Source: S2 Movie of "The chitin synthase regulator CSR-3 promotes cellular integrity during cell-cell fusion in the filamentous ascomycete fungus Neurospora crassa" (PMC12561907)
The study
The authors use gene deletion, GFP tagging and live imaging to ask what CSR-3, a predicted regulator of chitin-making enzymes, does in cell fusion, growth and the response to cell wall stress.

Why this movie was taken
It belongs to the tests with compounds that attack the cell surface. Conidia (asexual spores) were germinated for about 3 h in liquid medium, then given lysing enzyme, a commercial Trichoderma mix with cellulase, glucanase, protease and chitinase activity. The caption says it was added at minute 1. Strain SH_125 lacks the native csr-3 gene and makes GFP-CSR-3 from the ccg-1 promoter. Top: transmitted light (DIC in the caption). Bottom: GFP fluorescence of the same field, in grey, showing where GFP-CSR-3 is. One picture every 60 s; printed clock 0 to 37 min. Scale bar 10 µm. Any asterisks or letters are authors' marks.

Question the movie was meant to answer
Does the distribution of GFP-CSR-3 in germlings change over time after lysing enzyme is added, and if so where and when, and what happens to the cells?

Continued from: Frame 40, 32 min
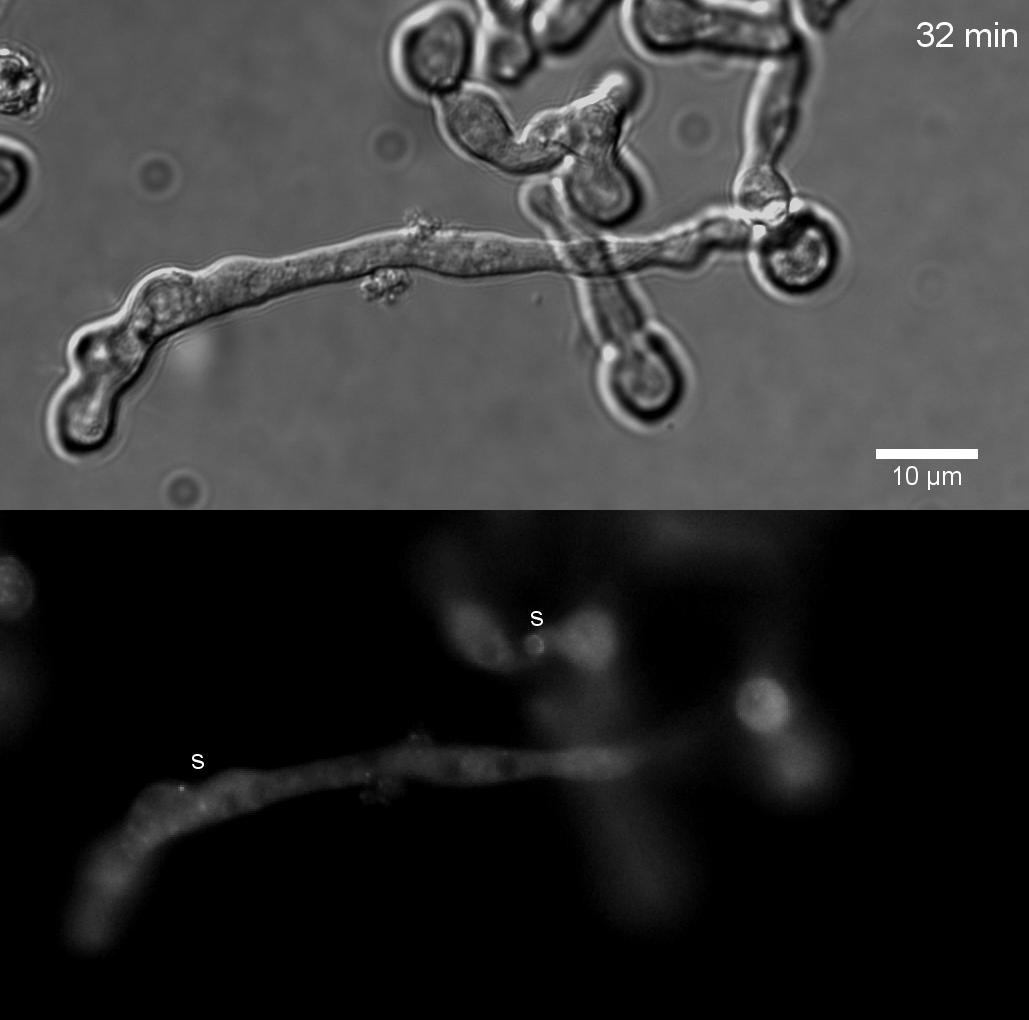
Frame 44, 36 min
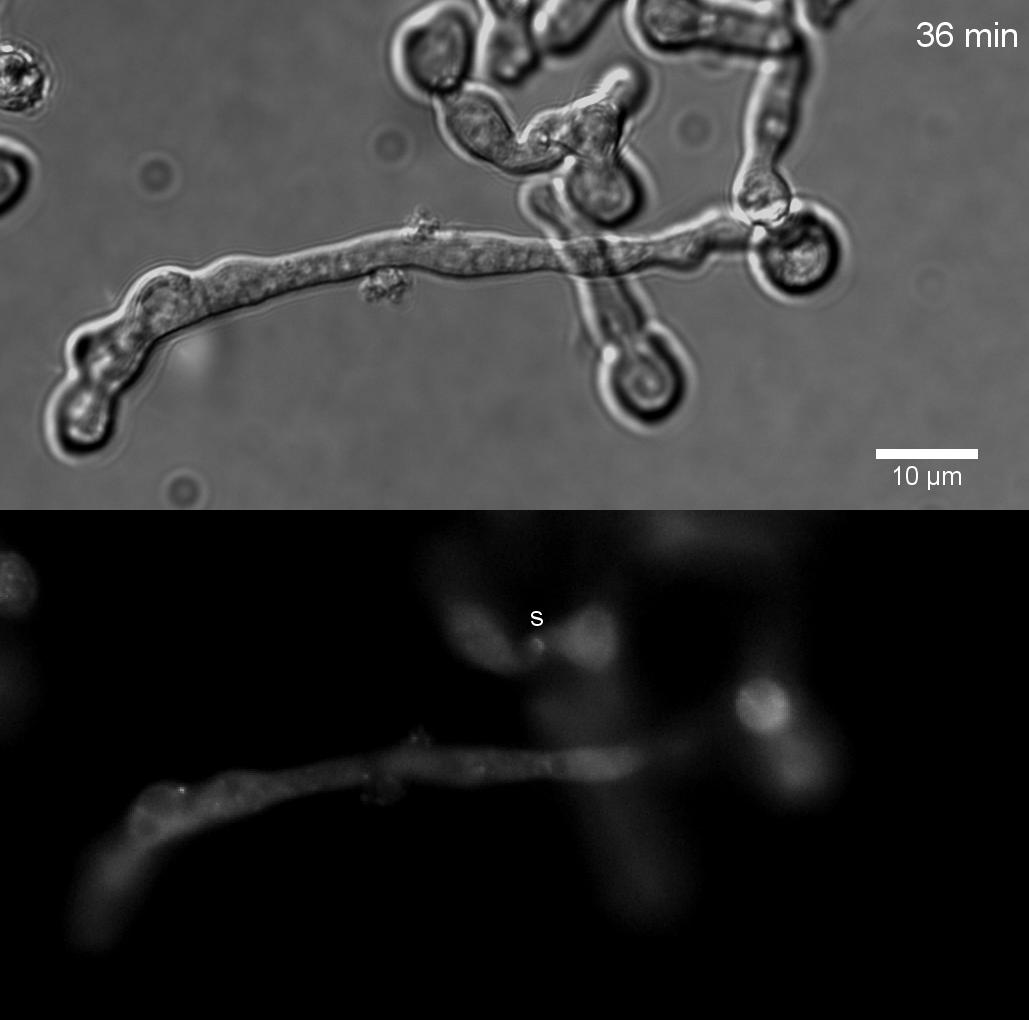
The long germling now has a visible cross-wall. In transmitted light a thin dark line crosses the tube at 35 and 36 min exactly where the GFP-CSR-3 ring closed. It was absent while the ring was constricting, so the ring most likely built a septum. GFP-CSR-3 has left this place: its central spot faded after 33 min. Departure once the wall is made fits a protein needed only during synthesis. The separate point at the upper edge, about 2 µm toward the bulging end, has stayed put and brightened, without expelled material; it could be a small repair site or a vesicle cluster.

The neck between the oval body and the branched cell is probably completing its own septum. The GFP-CSR-3 ring stays round to about 34 min, then becomes a smaller, weaker arc by 36, drawn toward the branched-cell side. Narrowing argues against a fusion pore, where this strain's CSR-3 widens, although tilt or focus could hide part of the ring. A small refractile point in the neck becomes clearer from about 34 min; it may be part of the new cross-wall, but could be an organelle.

No new leak appears. The germlings keep their shape and still hold cytosolic GFP-CSR-3. It has dimmed in the other cells too, as bleaching and focus drift would cause, so the dimming does not show loss through leaks. The branched cell's outgrowth now extends about 3 µm.

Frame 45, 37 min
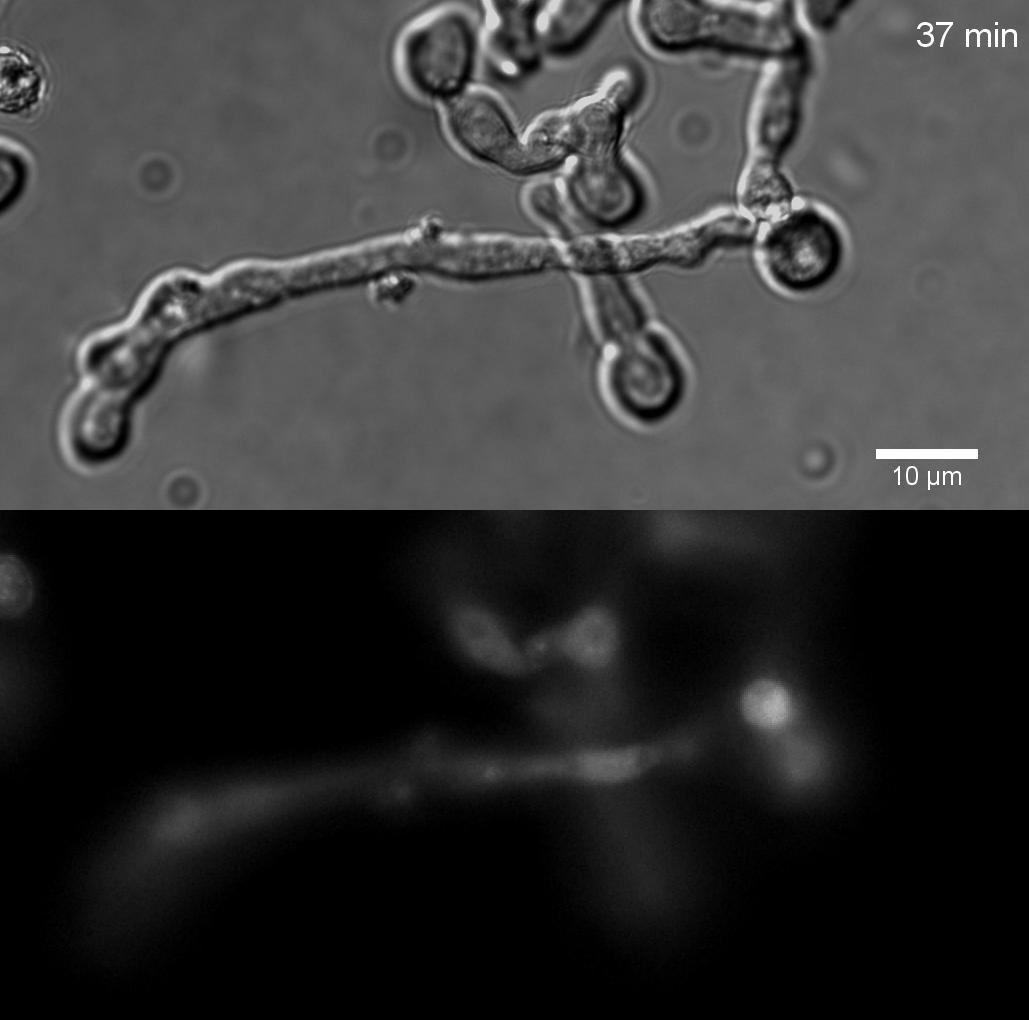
The germlings show no new response in this last minute, and GFP-CSR-3 remains mainly cytosolic. The long germling has shifted by about 1 µm and its bulging end has left the fluorescence focus. The point at its upper edge is therefore lost from view rather than shown to leave, and the new cross-wall and vacuole can no longer be judged. Both leaked clumps moved with the tube, so they are attached to its surface.

In the neck between the oval body and the branched cell, only faint GFP-CSR-3 points remain. This fits a septal ring that is nearly finished, though focus could also hide it.

Over the whole movie, CSR-3 never visibly coated the general surface. It gathered in three patches lasting about five to eight minutes, each beside material expelled in the same minute, then in rings at two sites, one of which left a visible cross-wall. The cells stayed intact, which fits local chitin repair, but chitin itself was not imaged, and without a strain lacking CSR-3 the movie cannot show that it was needed.

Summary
The germlings hold their turgor behind a wall containing glucans and chitin, which the lysing enzyme attacks. At 0 min GFP-CSR-3 is a largely even cytosolic pool. Within two minutes of enzyme addition, the long germling gathers CSR-3 in a small patch at its surface (3 min, a trace by 8), then in a second nearly 4 µm away (5 min, a trace by 12). At 15 min a third forms on the opposite side and lasts until 22. Each patch appears in the same minute as a tuft or clump of material outside the cell. When the second leak enlarges at 9 min, its patch widens. The larger clumps carry faint GFP and soon stop growing, so they are probably leaked cytoplasm from breaches that were quickly plugged. From 23 min CSR-3 forms a ring near the tube's bulging end that closes inward by 31, and a cross-wall is visible there at 35 min. From 31 min a second ring forms and narrows in the neck between the oval and branched cells. No visible germling bursts. Local chitin synthesis for repair is the likely purpose of the patches, though chitin was not imaged.

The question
The distribution does change, locally and temporarily. CSR-3 moves from cytosol to patches on the long germ tube beside expelled material (3 to 7, 5 to 11 and 15 to 22 min; see frames 13 and 23), then to one septum and one probable septum (about 23 to 36 min; frames 38, 40 and 43). It never visibly coats the whole surface. The cells keep their shape, with small leaks from one germling; GFP dims in non-leaking cells too, probably through bleaching and focus drift. The movie answers where and when clearly for that germling, but only partly overall. Other cells show at most small points, which also occur in this strain without enzyme (the paper's S1 movie), and many lie out of focus. That movie follows a fusing pair and shows no patch beside expelled material, but it is not a matched control, and no strain lacking CSR-3 shows that it is needed. Frame 45 is too defocused to judge late loss.

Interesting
1. The branched cell extends a narrow, round-ended outgrowth from about 20 min, reaching about 3 µm by 36, so it probably keeps growing under enzyme attack. Moderately sure; tilt could contribute. No CSR-3 concentration shows at its tip, but the tip lies out of fluorescence focus. Z-stacks with a membrane dye and a tagged chitin synthase would test whether growth there proceeds without CSR-3.

2. The three patches last about five, seven and eight minutes, in order of increasing amount of expelled material, and the third dims and rebrightens. CSR-3 might stay longer at larger breaches, with renewed damage recalling it. Low confidence from three patches in one cell. Laser wounds of different size with faster imaging, a calcium reporter and a chitin dye would test what sets the time.

3. The long tube builds a septum as its third patch ends, close to its vacuolated end. Septation could isolate damaged compartments, or simply follow the normal cell cycle. Confident of the septum, which left a cross-wall; low confidence in its purpose. Untreated germlings imaged for the same time, with nuclear and actin-ring markers, would separate these.

